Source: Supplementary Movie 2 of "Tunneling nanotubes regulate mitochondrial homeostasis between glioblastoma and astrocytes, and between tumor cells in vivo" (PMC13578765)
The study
The authors film live glioblastoma cells in culture to study tunneling nanotubes (TNTs), thin membrane bridges between separate cells, and how mitochondria behave in them. They use live imaging because chemical fixation can break the thinner TNTs.

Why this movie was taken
It is part of the basic description of TNT dimensions in the human glioblastoma line U251, with no drug treatment. Cells express LifeAct-iRFP670 (F-actin, cyan) and mitoDsRED (mitochondria, red). It is a single panel, a magnified region showing one TNT running between two cells. A line drawn across the TNT (yellow in the first frame) is an overlay marking where apparent diameter is measured from the LifeAct intensity profile. Spinning-disk confocal, one frame every 2 min, 32 min in total; the clock starts at 00:00. Scale bar 5 µm. The last frame of the file is blank except for the scale bar and should be ignored.

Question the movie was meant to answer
What is the apparent diameter of the TNT, and does it vary along its length or over time?

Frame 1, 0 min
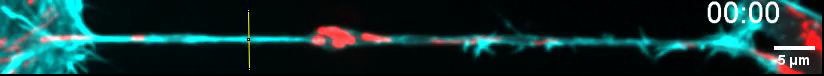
Two U251 glioblastoma cells are joined by a tunneling nanotube, a membrane tube held out by an F-actin core and, in other work, able to carry organelles between cells when open at both ends. LifeAct labels that actin and mitoDsRED the mitochondria. The experiment asks how wide the tube is and whether its width holds along its length and over time. Because a thin tube lies near the resolution limit, the LifeAct profile gives an apparent diameter, and it reports the actin rather than the membrane itself.

At the start the bridge is already formed and looks taut, running nearly straight for roughly 75 µm from an actin-rich, fanned base on one cell to a broadened foot on the other. The two halves differ: the stretch where the width is measured is smooth and evenly filled with actin, whereas the half toward the other cell bears short, filopodia-like actin side branches. Mitochondria are already inside, as slim elongated pieces and one cluster about 5 µm long that is far wider than the tube beside it. The membrane there is probably stretched around this cargo, so local width may depend on contents. One frame cannot show whether the mitochondria are moving, or whether the tube is open-ended.

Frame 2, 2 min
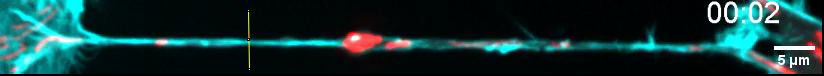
The mitochondria in the tube are being carried toward the cell with the broadened foot. The large cluster advances about 3.5 µm in 2 min, roughly 30 nm/s net, and the slim pieces ahead of and behind it shift about 3 µm the same way. The first cell's base stays put, so this is not stage drift.

The shared direction and similar distances suggest a common driver. Some actin side structures also seem displaced that way, so the actin core or membrane may be sliding along with its cargo. Kinesin or myosin transport remains possible, since 2 min sampling would average over pauses.

The cluster has become shorter and rounder, with a bright LifeAct spot near its trailing end, perhaps actin gathered around the cargo, though its role is unclear. The wide region therefore travels with the mitochondria, supporting cargo-dependent local width, while the actin at the measuring line remains thin. The mid-tube tuft has flattened against the tube, whereas one long, thin spike persists and a pair of short ones stands nearer the foot, as expected of dynamic filopodia-like actin.

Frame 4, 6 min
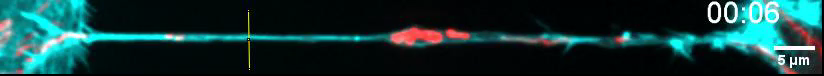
The mitochondria continue toward the broadened foot, but not all at one speed. The large cluster's trailing end advances about 6 µm in 4 min (roughly 25 nm/s net), while its front and the slim piece just ahead cover about 7 µm, so the cluster elongates again. The small mitochondrion nearest the first cell moves under 2 µm and almost stops after 4 min.

Actin tufts in the distal half shift the same way at comparable rates, strengthening the idea that cargo rides a moving actin core there. The lag near the first cell argues against the whole tube sliding as a rigid rod; perhaps actin is drawn toward the second cell, with motors adding to it.

Behind the cluster the actin narrows again to a thin strand, flaring only at its edge, so local widening looks reversible; the measuring line remains thin. The bright LifeAct spot has not stayed with the cluster, weakening a cargo-bound role, and a new tuft near the foot shows that side branches turn over rather than simply disappear.

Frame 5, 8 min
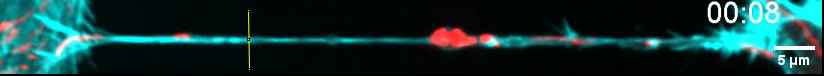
The large mitochondrial cluster moves faster toward the foot: its trailing end advances nearly 5 µm in 2 min (about 40 nm/s net, against 25 before), its front about 4 µm, so it compacts again. The mitochondria ahead move 3-4 µm, while the small one near the first cell creeps under 1 µm. That gradient persists, as expected if actin is drawn toward the second cell, though motors could also run at different speeds. The tuft nearest the foot appears to have merged with it, consistent with actin flowing in there, while a spiky tuft midway looks new.

At 6 min LifeAct ran along one flank of the cluster; where the cluster then sat, only a thin strand remains. The mitochondria probably lie beside the actin bundle under a stretched membrane that relaxes within 2 min of their passage. Width is thus locally transient, yet LifeAct alone would underreport the membrane bulge. The measuring line still crosses thin actin.

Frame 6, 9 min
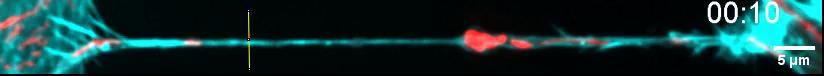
The mitochondria keep travelling toward the broadened foot, but not all together. By the movie's clock, now 10 min, the large cluster's two ends, the piece just ahead and the small one nearest the foot advance about 3.5-4.5 µm in 2 min (roughly 30-35 nm/s net). The long, slim mitochondrion midway gains only about 1-2 µm, and the thin actin spike beside it barely moves. A small actin bump on the tube behind the cluster does shift about 3.5 µm, so actin flow may carry the cluster, while slim cargo ahead is held back or moved by separate motors. The small mitochondrion near the first cell moves again, by a little over 1 µm, so it lags without being anchored. The long mitochondrion at that cell's tube root, there from the start, creeps about 2 µm forward along with the root itself, so it has not clearly entered the tube.

The cluster becomes blunt behind and tapered in front, as a soft cargo squeezed in a narrow tube might. LifeAct flares only against its rear and is a thin strand about 0.6 µm wide where it sat before, whereas the stretch ahead is broader, about 1 µm, partly because slim mitochondria lie in it. Near the first cell, actin forms a thicker segment that thins before the measuring line, so actin width also varies apart from the large cluster.

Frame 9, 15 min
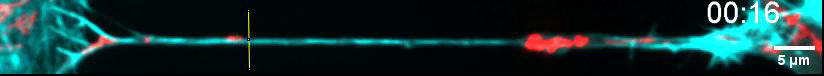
The mitochondria move in stop-and-go fashion: between 10 and 14 min by the clock the large cluster's rear gains only about 1.5 µm, then nearly 6 µm in the last 2 min (roughly 50 nm/s net). A small actin knob on the tube behind it pauses too, then jumps about 4.5 µm, as do the pieces ahead, while the first cell stays put. This shared timing favours intermittent pulling of the actin core, perhaps from the second cell, over independently timed motors. The small mitochondrion near the first cell joins the surge by over 3.5 µm, so its earlier lag was not a fixed gradient.

The foot spreads spikes, then consolidates into a tapered cone, and a small mitochondrion appears at the first cell's tube root, probably split from the longer one there.

The cluster catches the piece ahead and becomes longer and slimmer; fusion cannot be resolved. Narrow actin remains where it sat. The thick actin segment near the first cell has also thinned, so apparent width changes there without large cargo. The measuring line still crosses thin actin, but a small mitochondrion now approaches it.

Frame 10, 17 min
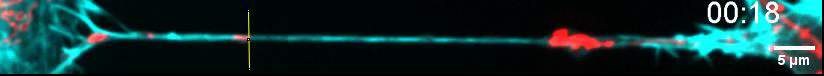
The mitochondria keep moving toward the broadened foot, but the surge has eased. The large cluster's rear and front each advance about 3 µm in 2 min (roughly 25 nm/s net), and the slim mitochondria ahead move a similar distance. The small mitochondrion near the first cell gains only about 1 µm and the one closer to that cell's root barely moves, so the lag at that end returns. Actin pulled mainly from the second cell could explain this, as could motors working unevenly.

That small mitochondrion has now reached the measuring line without an obvious bulge, so slim cargo probably fits within the tube's existing width. The large cluster instead rises bluntly to one side of the tube at its rear, and the actin narrows to a thin strand just behind it. Widening therefore seems to depend on cargo size.

The foot's cone has opened into spiky protrusions again, showing continued actin remodelling. A short actin thickening near the first cell, without a mitochondrion, shows that LifeAct width also varies independently of cargo.

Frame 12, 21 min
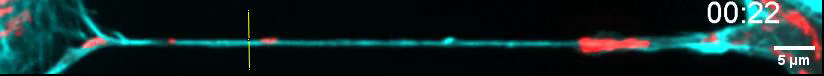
The mitochondria are slowing as the large cluster reaches the second cell's tapered foot. Its rear advances only about 2 µm per 2 min (roughly 15 nm/s net), while its front gains about 1.5 then 3 µm, so the cluster lengthens, perhaps because its front enters a wider tube. The small mitochondrion crosses the measuring line and moves on at a similar pace, and a mid-tube actin knob shifts about 2 µm the same way, still consistent with shared actin flow. The one nearer the first cell keeps up at first, then nearly stops, so motors or local tethering may also contribute.

LifeAct now faintly borders the cluster on both sides, refining the earlier one-sided picture: actin can splay around large cargo. The small mitochondrion passes the line beside thin actin with no lasting widening.

The foot loses its spikes and narrows to a smooth cone, and actin dims in the adjoining cell edge. This suggests protrusions there have been retracted or disassembled, though a focus change could contribute to the dimming. Delivery into the cell body is not yet visible.

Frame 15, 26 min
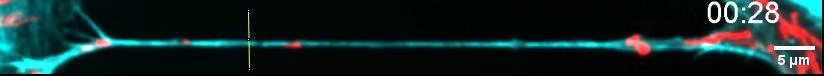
The large mitochondrial cluster separates at the second cell's foot, and its leading part passes into the widening base. The slowdown noted earlier was only a pause: the cluster first advances 4-5 µm in 2 min (roughly 35-40 nm/s net). By 26 min on the clock a gap has opened; the slim front piece extends about 5 µm further, while the rear gains under 1 µm, nearly stalls and rounds into a knot about 3 µm long. This could be fission under tension or the parting of mitochondria merely pressed together. The front piece may also include one already in the foot.

An actin knob behind appears to surge and then slow like the rear piece, favouring shared actin flow within the tube. The front piece outruns both, so motors in the foot probably pull it separately.

Actin opens from a compact cone into strands around the entering cargo. Behind it, the tube stays narrow while LifeAct brightens, suggesting actin refills the vacated stretch. The measuring line still crosses thin actin.

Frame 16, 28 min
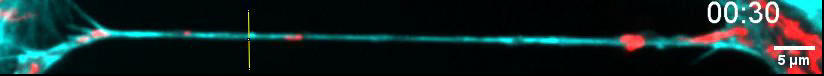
Transport through the tube has nearly stopped. The small mitochondrion beyond the measuring line and the one nearer the first cell hardly move, a faint actin bump farther along also holds its place, and the rear piece of the large cluster slips back about 0.5 µm as its two lobes merge into one compact knot. Because the bump and cargo pause together, the halt fits stalled actin flow, probably with slight recoil, though independently paused motors are not excluded. The gap to the front piece persists, so delivery remains partial.

The first cell's base has shifted about 1 µm sideways and 0.5 µm back, taking both root mitochondria with it, so neither has entered the tube. The far end moves much less, so this is probably cell movement rather than stage drift. The tube pivots yet stays straight, as expected under tension, and its actin remains thin at the line. More mitochondria are visible in the second cell, but focus could explain that.

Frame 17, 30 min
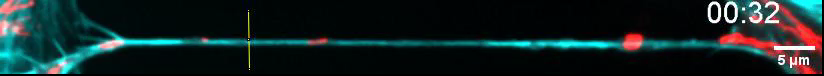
Transport resumes along the tube while the large rear mitochondrial knot stays stalled, so the pause ended unevenly. By the clock, between 30 and 32 min, the mitochondrion beyond the measuring line advances about 3 µm and the one nearer the first cell about 2 µm. The latter roughly matches a 2 µm shift of that cell's tube root toward its partner, so root movement may account for much of its travel. A faint actin bump most of the way to the knot also moves about 2 µm, so much of the tube's actin appears to slide with the root. The knot gains nothing, which suggests that bulky cargo is stuck or held locally while actin moves up behind it, rather than that actin flow has stopped everywhere.

The front piece's trailing end withdraws about 4 µm into the second cell, widening the gap and extending the partial delivery. The leading root mitochondrion moves with the tube's base, so neither root mitochondrion has clearly entered the tube.

LifeAct is brighter near the root and behind the knot than at the measuring line, but the bare tube's apparent width is similar in all three places, about 0.65-0.75 µm. The brightness probably reports how much actin fills the tube, while the knot, far wider, shows where the membrane must bulge.

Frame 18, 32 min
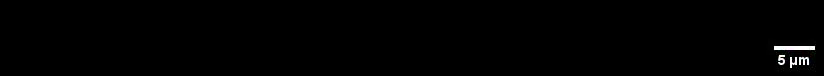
This final frame carries no image of the cells, so it says nothing about tube rupture, bleaching or cell loss. The biology ends at 32 min on the clock, with the nanotube intact and straight, the large mitochondrial knot still held short of the second cell, and the front piece drawn into that cell's base.

Across the movie, the tube's actin stays about 0.6-0.8 µm wide beside the measuring line, even as a small mitochondrion passes. The distal half starts broader, about 0.9-1.1 µm, and settles to roughly 0.65-0.75 µm once the large cluster has gone by. The cluster itself is over 2 µm wide, and that widening travels with it and relaxes behind it, so the tube probably has a narrow resting calibre and a membrane compliant enough to stretch around bulky organelles. In neuronal cells, mitochondria likewise bulge the thin tubes that carry them, and such tubes often run in bundles (PMC6341166), which could explain a broader distal half. Apparent diameter therefore varies along the length and over time, though LifeAct may miss membrane bulges and the bare tube is not far above the resolution limit. What drives the mostly one-way, stop-and-go transport, actin flow, motors or both, remains unresolved.

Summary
Two U251 cells are joined by an already formed, taut nanotube about 75 µm long, with an actin core carrying mitochondria. Transport runs almost entirely toward the cell with the broadened foot. The large mitochondrial cluster moves in a stop-and-go way, about 14 µm in the first 8 min (roughly 30 nm/s net) and about 38 µm by 28 min (roughly 23 nm/s net), with a near-pause at 10-14 min and a surge at 14-16 min. Actin knobs and tufts often move and pause with the cargo, suggesting shared actin flow, though slim mitochondria sometimes lag and the rear knot later stalls while actin behind it still moves, so motors or local obstruction probably also act. Side branches on the distal tube persist to 20 min and are gone by 22 min, while the foot repeatedly spreads spikes and narrows to a cone. By 26 min the cluster has parted: its leading portion enters the second cell's base, while the rear knot stalls in the tube through 32 min. Delivery is therefore partial. The tube stays intact and nearly straight throughout.

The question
Largely answered, for apparent diameter. Beside the measuring line the LifeAct profile is about 0.67 µm wide at half maximum and stays between roughly 0.6 and 0.8 µm at every time, with no trend, even as a small mitochondrion passes at 18-20 min. Along the length it varies. The bare tube behind the large cluster is similarly narrow (about 0.65 µm), the distal stretch ahead is broader (about 0.9-1.1 µm through 14 min, partly because slim mitochondria lie in it), and actin near the first cell's root reaches about 0.9 µm at 10-12 min. Over time, the distal stretch narrows to about 0.65-0.75 µm after the cluster passes. The cluster itself is about 2.5 µm wide, where the membrane must bulge; this is a travelling cargo enlargement rather than the tube's own calibre. These widths come from the displayed, blurred LifeAct signal, near the resolution limit, and report actin rather than membrane, so the true tube may be thinner. The final blank frame adds nothing.

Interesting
First, actin landmarks and mitochondria often surge and pause together, most clearly at 14-16 min. The second cell may pull the actin core, carrying cargo along. Confidence is moderate, because some slim mitochondria and actin spikes move less than the cluster; photobleached marks on actin and membrane, tracked while myosin or kinesin is inhibited, would separate flow from motor transport.

Second, large cargo bulges the tube while a small mitochondrion passes without obvious widening, and the bulky knot stalls near the foot even while an actin bump behind it advances at 30-32 min. Membrane compliance and cargo size may limit delivery; in neuronal cells, mitochondria also bulge the thin tubes that hold them (PMC6341166). I am fairly sure of the local widening, less sure that size causes the stall; a membrane dye, tension changes and fragmented or elongated mitochondria would test this.

Third, the cluster separates at the foot by 26 min, and its front piece later withdraws into the second cell. This could be fission under tension or the parting of mitochondria merely pressed together. Confidence in the separation is high, in its mechanism low; a photoactivatable matrix marker with Drp1 imaging or inhibition would distinguish them.

